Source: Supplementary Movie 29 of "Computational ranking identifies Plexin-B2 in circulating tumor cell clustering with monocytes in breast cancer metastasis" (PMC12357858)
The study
The authors ask whether the transmembrane protein Plexin-B2 (PLXNB2) affects how breast cancer cells associate with each other and with blood cells. They lower or remove it in cultured tumor cells and image the cells over time in an IncuCyte live-cell imager.

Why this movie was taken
It is the control (siCon, non-targeting siRNA) for Supplementary Fig. S5h; a companion movie shows cells given PLXNB2 siRNA. The cell line is not named in the available text; human HS578T or SKBR3, or mouse 4T1, are likely. By the general protocol, cell lines are trypsinized, resuspended as single cells and plated at 20,000 per well in PolyHema-coated 96-well plates, which limit attachment. The single panel is label-free, in grayscale, with no fluorescent marker. The printed field is 1.70 x 1.27 mm; scale bar 300 µm. There are 10 frames, about 9 distinct; no clock is printed and the frame interval is not stated.

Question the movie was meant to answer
How are control cells arranged in the well, as single cells or in groups, and does this change over time?

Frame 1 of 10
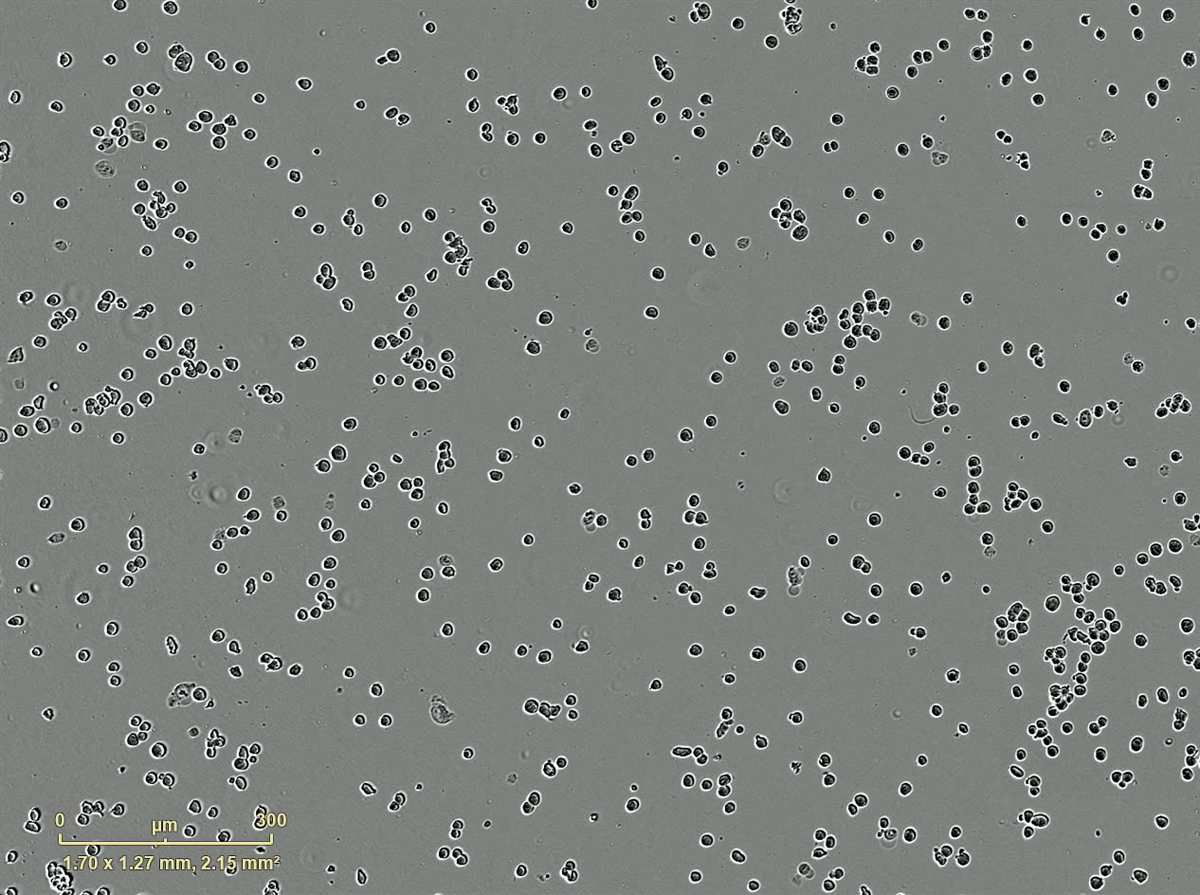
These are breast cancer cells that have lost their attachments: trypsin cut the adhesion proteins holding them to each other and to the dish, and the PolyHema coating now gives their integrins little to grip. With no footing for spreading, cortical actomyosin tension pulls each cell into a ball, and nearly all of the several hundred cells here are compact, bright-rimmed spheres roughly 15–20 µm across. Detached carcinoma cells commonly rejoin by settling, drifting or crawling into contact, then building junctions from cadherins and other surface proteins. In other work, such clustering helps circulating tumor cells survive and seed metastases. The experiment asks whether Plexin-B2, a transmembrane semaphorin receptor, contributes to this; these siCon cells should retain it and set the baseline.

At this point the population is mostly dispersed. Many cells are single, with pairs, triplets and a few looser, crowded groups whose members keep distinct round outlines. That suggests contact without compaction, though one frame cannot separate adhesion from chance settling or incomplete dissociation. A few cells are elongated or bear small protrusions, so some cortices are not uniformly tense. Scattered pale, granular bodies are probably dying cells or remnants, perhaps from detachment or transfection stress.

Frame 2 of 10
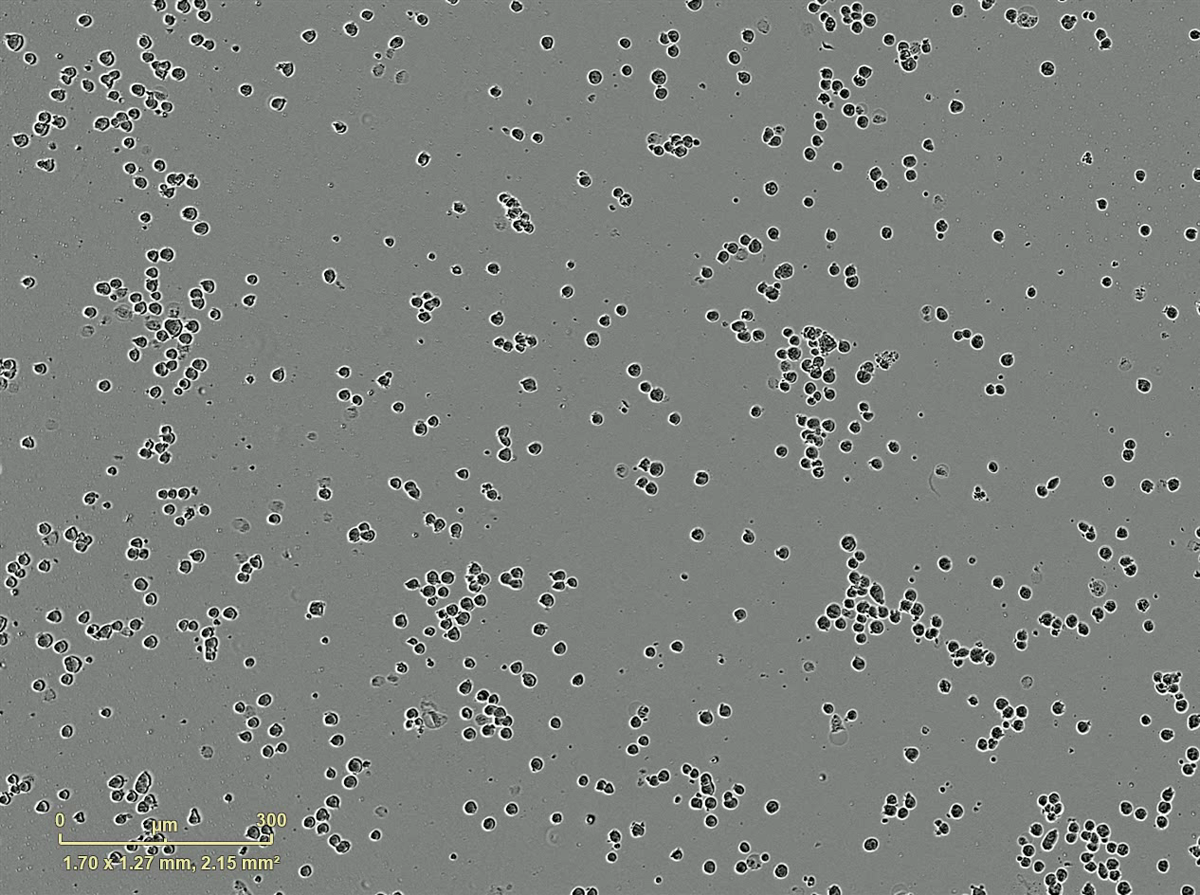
The cells are gathering into larger but still loose groups. Chains and patches of roughly 15–30 cells now stand beside emptier areas, although many singles, pairs and triplets remain. Almost no living cell can be matched to its earlier position, so the population has shifted widely. One pale, flattened remnant, probably a dead cell, is an exception: it stays where it was, so the coating can hold some bodies, and a few cells now lie against it. None of the round cells has spread, which fits cells that the coating leaves unanchored and that fluid motion or settling carries into one another, more than cells crawling together, although crawling cannot be excluded.

Where cells meet, they keep round outlines and touch over small areas, often in branching strings. That is what weak sticking on contact would give, before cadherin junctions and actomyosin tension, as known from other spheroids, draw cells into a compact ball. Crowding by drift alone could look similar; groups that persist and tighten would argue for adhesion.

Several cells carry knobs or have become granular clumps, probably blebs and apoptotic fragments, as expected if some detached cells are dying from lost integrin signalling (anoikis). Fine specks are also more numerous, but texture of the well floor can look like them.

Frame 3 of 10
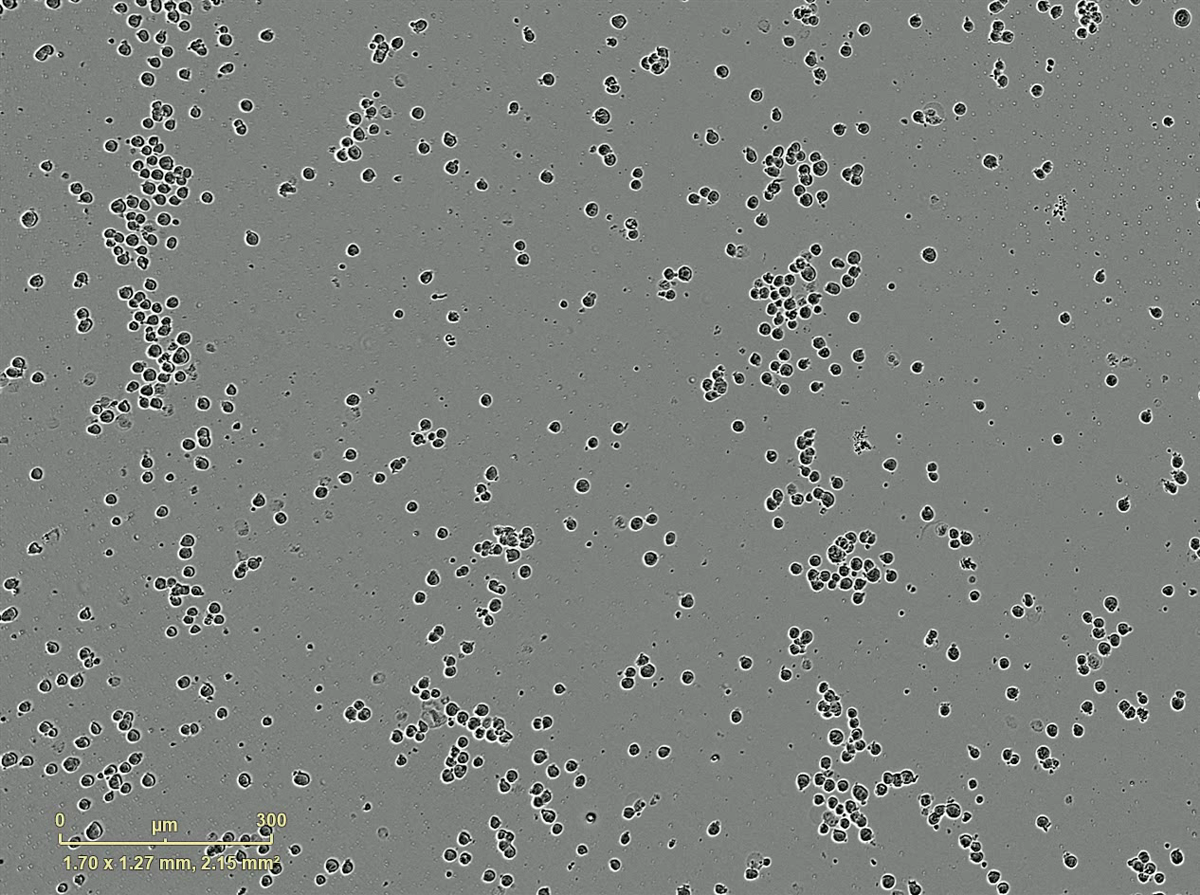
The cells are being brought closer together, and in a few places they are starting to hold on. Crowds of some 20–40 cells now lie in rough bands, in much the same regions as before, although few individual cells can be followed. Return to the same zones suggests that fluid flow, or shallow dips in the coating, concentrates cells there, so the crowding alone says little about adhesion. The pale remnant is still fixed in its place and now has a loose group around it, so an anchored body may also catch passing cells.

The smaller clumps are better evidence. Several groups of about 5–12 cells are packed closely enough that their borders overlap or become hard to separate, whereas most cells in the large crowds keep round outlines and gaps. Cell-cell junctions may be starting to form in these clumps, though stacking or dying cells could also blur the borders. Many singles and pairs remain, so assembly is incomplete.

Death continues alongside: at least two bodies have broken into loose granules, resembling apoptotic fragmentation. The fine speckle that has spread between the cells is weaker evidence, because many of the small pale rings belong to the well floor.

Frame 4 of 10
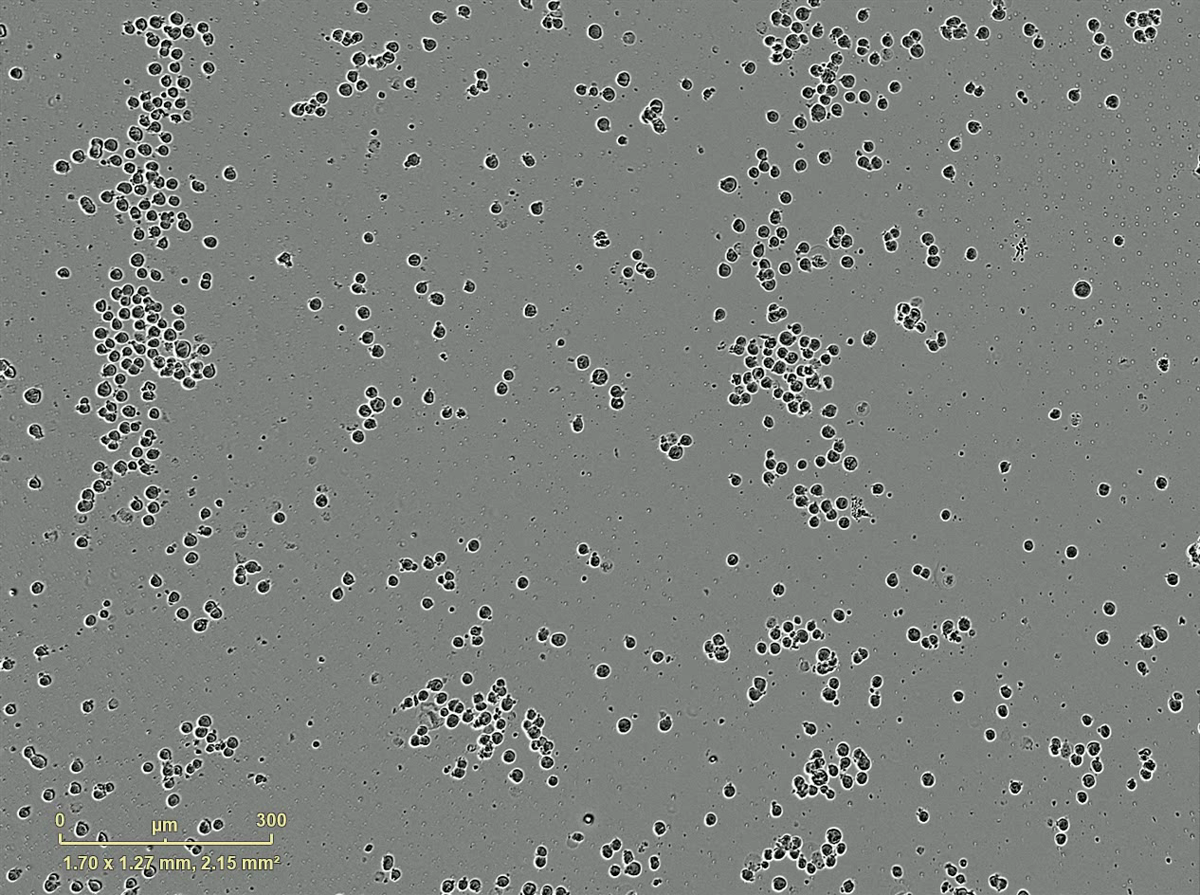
The cells are being carried together, mostly passively. The two loosely fragmented, probably apoptotic bodies make the best tracers because they cannot crawl. If I have matched them correctly, each moved roughly 80–100 µm, in different directions, so a simple shift of the imaged field would not explain it. Medium currents or sliding on the low-grip coating probably move living cells in the same way. One body now lies against a group it was previously separated from.

The central crowd has become denser, rising from roughly 25–30 cells to about 40, and the long band at one side is more continuous. Most members still have round outlines with visible gaps, so collection is outpacing junction formation and compaction. A few groups of about 4–7 cells remain tightly packed, some including granular, probably dying cells. My earlier suggestion that cells were starting to hold on remains unproven, because I cannot follow most of those clumps reliably. Many singles and pairs persist.

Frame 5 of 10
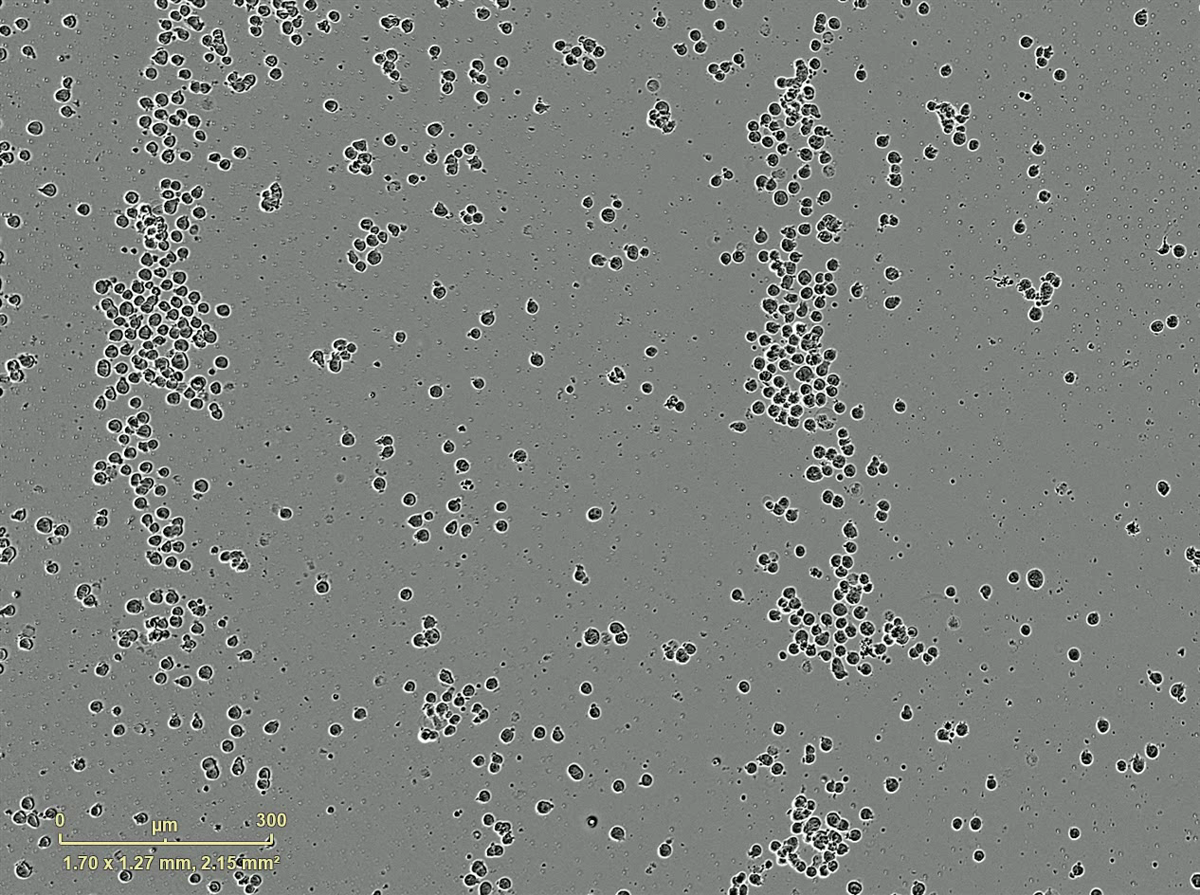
Transport is still concentrating the cells faster than they are bonding. The central crowd now holds roughly 60-70 cells and is stretching into a band almost as continuous as the one on the opposite side, while the territory beside it stays sparse. Bands reforming along the same lines again point to currents or shallow troughs in the coating rather than to cells seeking each other.

If the fragmented bodies are matched correctly, one slid about 190 µm into the lower crowd and the other about 50 µm to lie beside a tight clump of some 7-8 cells. Such unequal movement of dead material favours passive drift.

That clump may be one previously seen nearby, carried as a unit. If so, its cells are adhering, since unbonded neighbours would tend to separate. Most band members, however, remain round with gaps, so compaction is not evident. One cell bears a long thin process, possibly a rare attempt to attach or a retraction fibre.

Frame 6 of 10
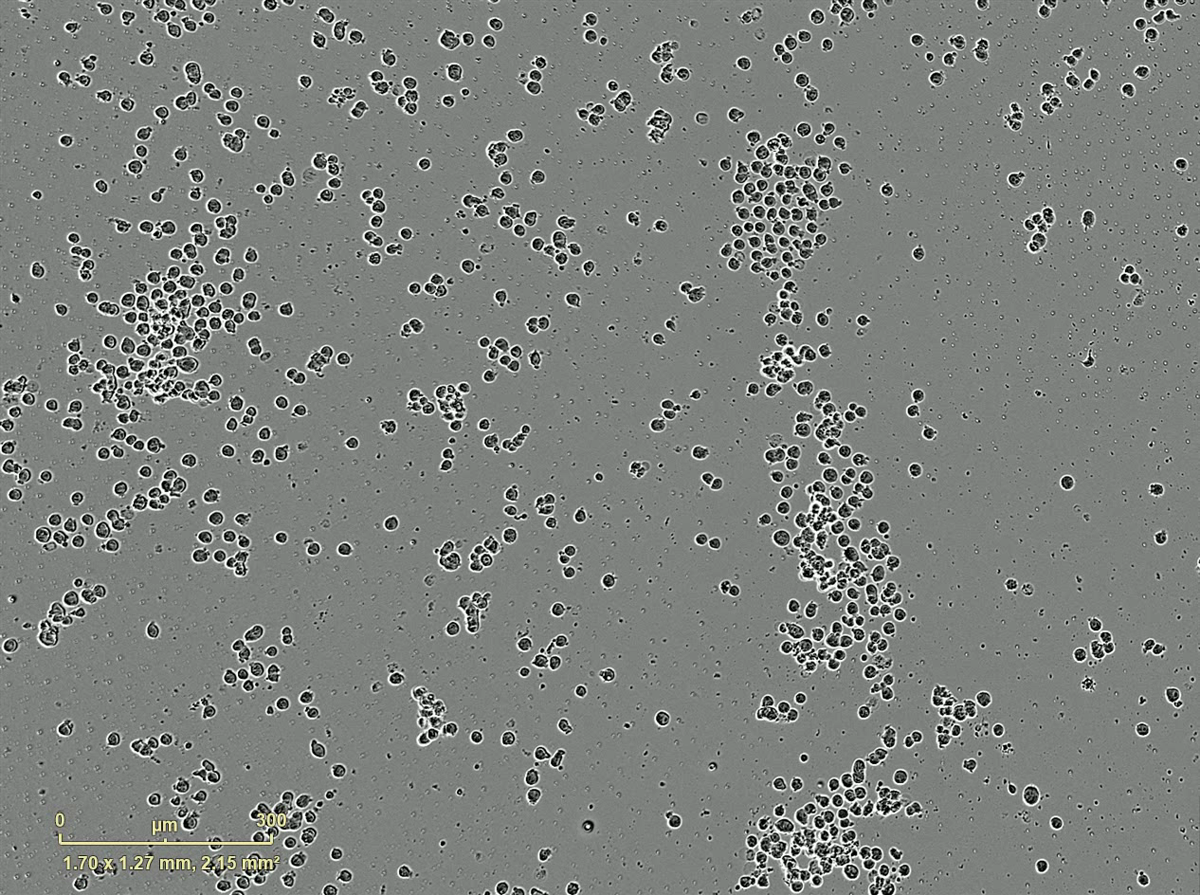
Crowding in these control cells is partly reversible, so most neighbours are probably not yet bonded. One band has lost its continuity: its densest middle remains as a crowd of roughly 80 cells, while cells above and below it are now scattered, and the territory between the bands holds more singles and small groups. The other band has broken into patches. This corrects my picture of steadily consolidating bands, since the currents that gather cells apparently also disperse them.

Two kinds of association now coexist. The upper patch of the second band, some 50–60 cells, is a loose raft of round, evenly spaced cells about 19 µm apart, barely separated or just touching: crowding without compaction. Just below, about 8–10 cells are packed so closely that their outlines merge. Similar blurred cores have appeared inside the 80-cell crowd and the lower crowds.

One knot can be placed in time. The loose group around the anchored pale remnant has become a tight knot of about 10–12 cells in the same spot, now covering it. Compaction there favours local adhesion, through cadherins or other surface proteins, with the remnant perhaps as an anchor; stacked or dying cells could look alike.

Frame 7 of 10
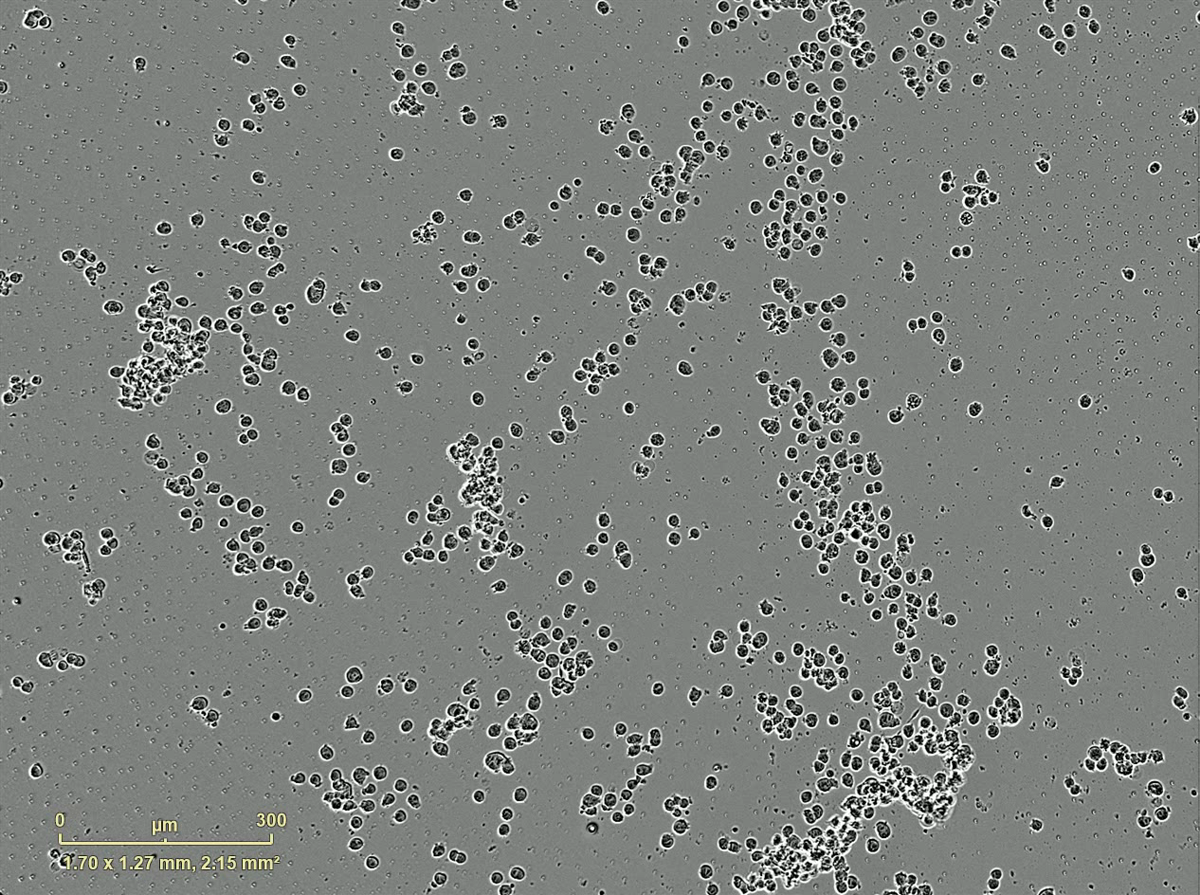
Some of these control cells are now packing into dense, multicellular clumps, the strongest hint of adhesion so far. The crowd in the first band, about 80 mostly separate, round cells around two blurred cores, has given way to a mass whose borders merge, with emptier ground around it. Its footprint has halved, from about 32,000 to 16,000 µm². It is too merged to count, but probably holds 50 or more cells, so both packing and loss of loose neighbours contribute. A similar elongated clump has appeared between the bands, and the lower crowds form a dense arc.

If cells are bonding, new contacts would survive the drift while actomyosin tension pulls neighbours closer. Cells piling into a shallow dip could look similar, and the clumps' bumpy, granular edges show they are not yet smooth spheroids.

The loose cells behave differently. The first band's side of the field has lost about a third of its visible cells while the middle and the other band have gained, so unbonded cells are probably being carried across. The loose raft has not kept its form: round cells there are now strung out with gaps, which supports the view that it was crowded rather than bonded. Many singles and pairs persist, so clustering remains partial.

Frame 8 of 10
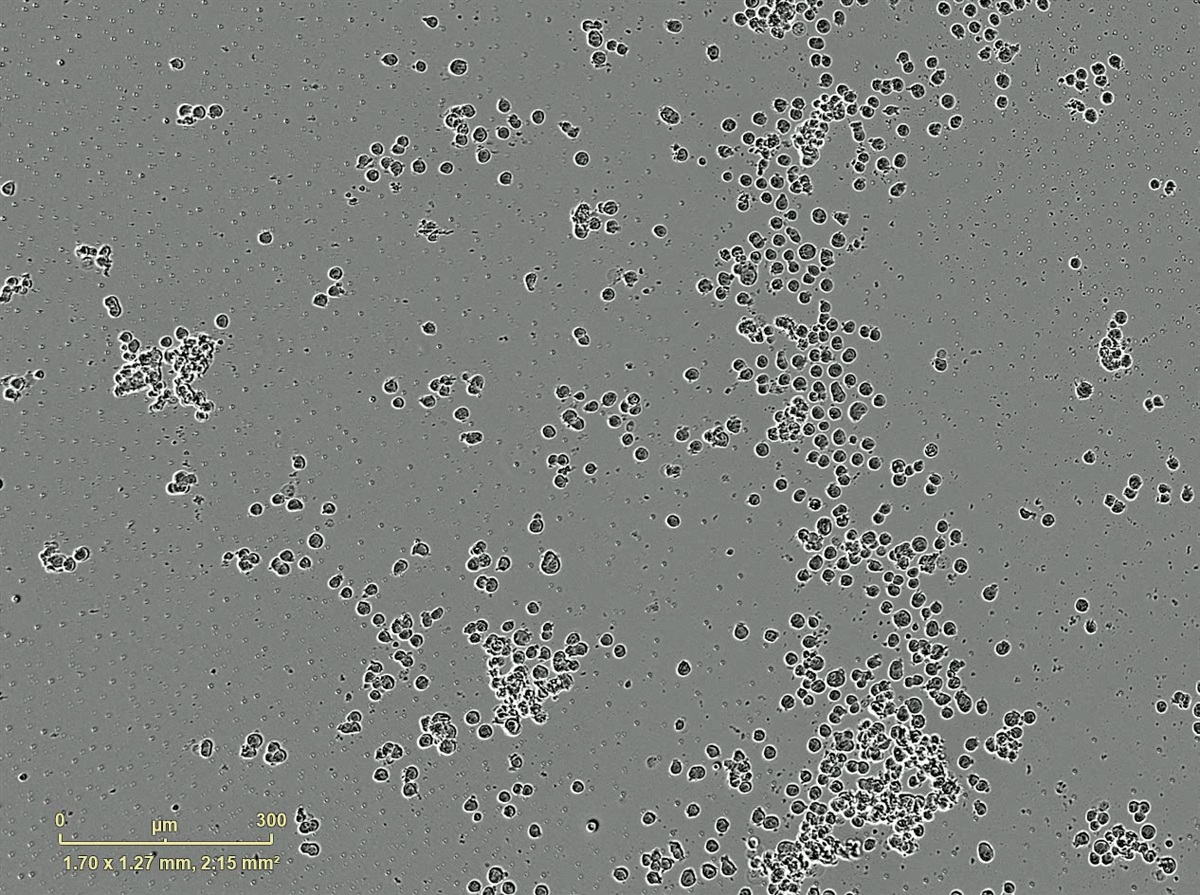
Adhesion in these control cells now looks more likely, because one dense clump has persisted while the looser cells around it were redistributed. The mass in the first band keeps its merged borders and nearly the same footprint, about 15,000 µm², and has shifted only some 30 µm. The visible cells on its side of the field have meanwhile halved, while the other band has gained. The mass has changed from a compact diagonal body to two lobes separated by a deep cleft, so its cells hold together locally but the whole can still open and rearrange; actomyosin tension has not rounded it into a spheroid. A dip in the coating could also retain it.

The elongated clump between the bands is no longer where it was. A dense core fringed by round cells now lies about 250 µm away, where a loose group had been; the clump may have drifted there intact and merged, but I cannot track it.

The lower arc has filled into a broad mass of probably over 100 cells. The other band is continuous again, mostly of separate round cells with a few tight knots, so crowding and bonding still coexist.

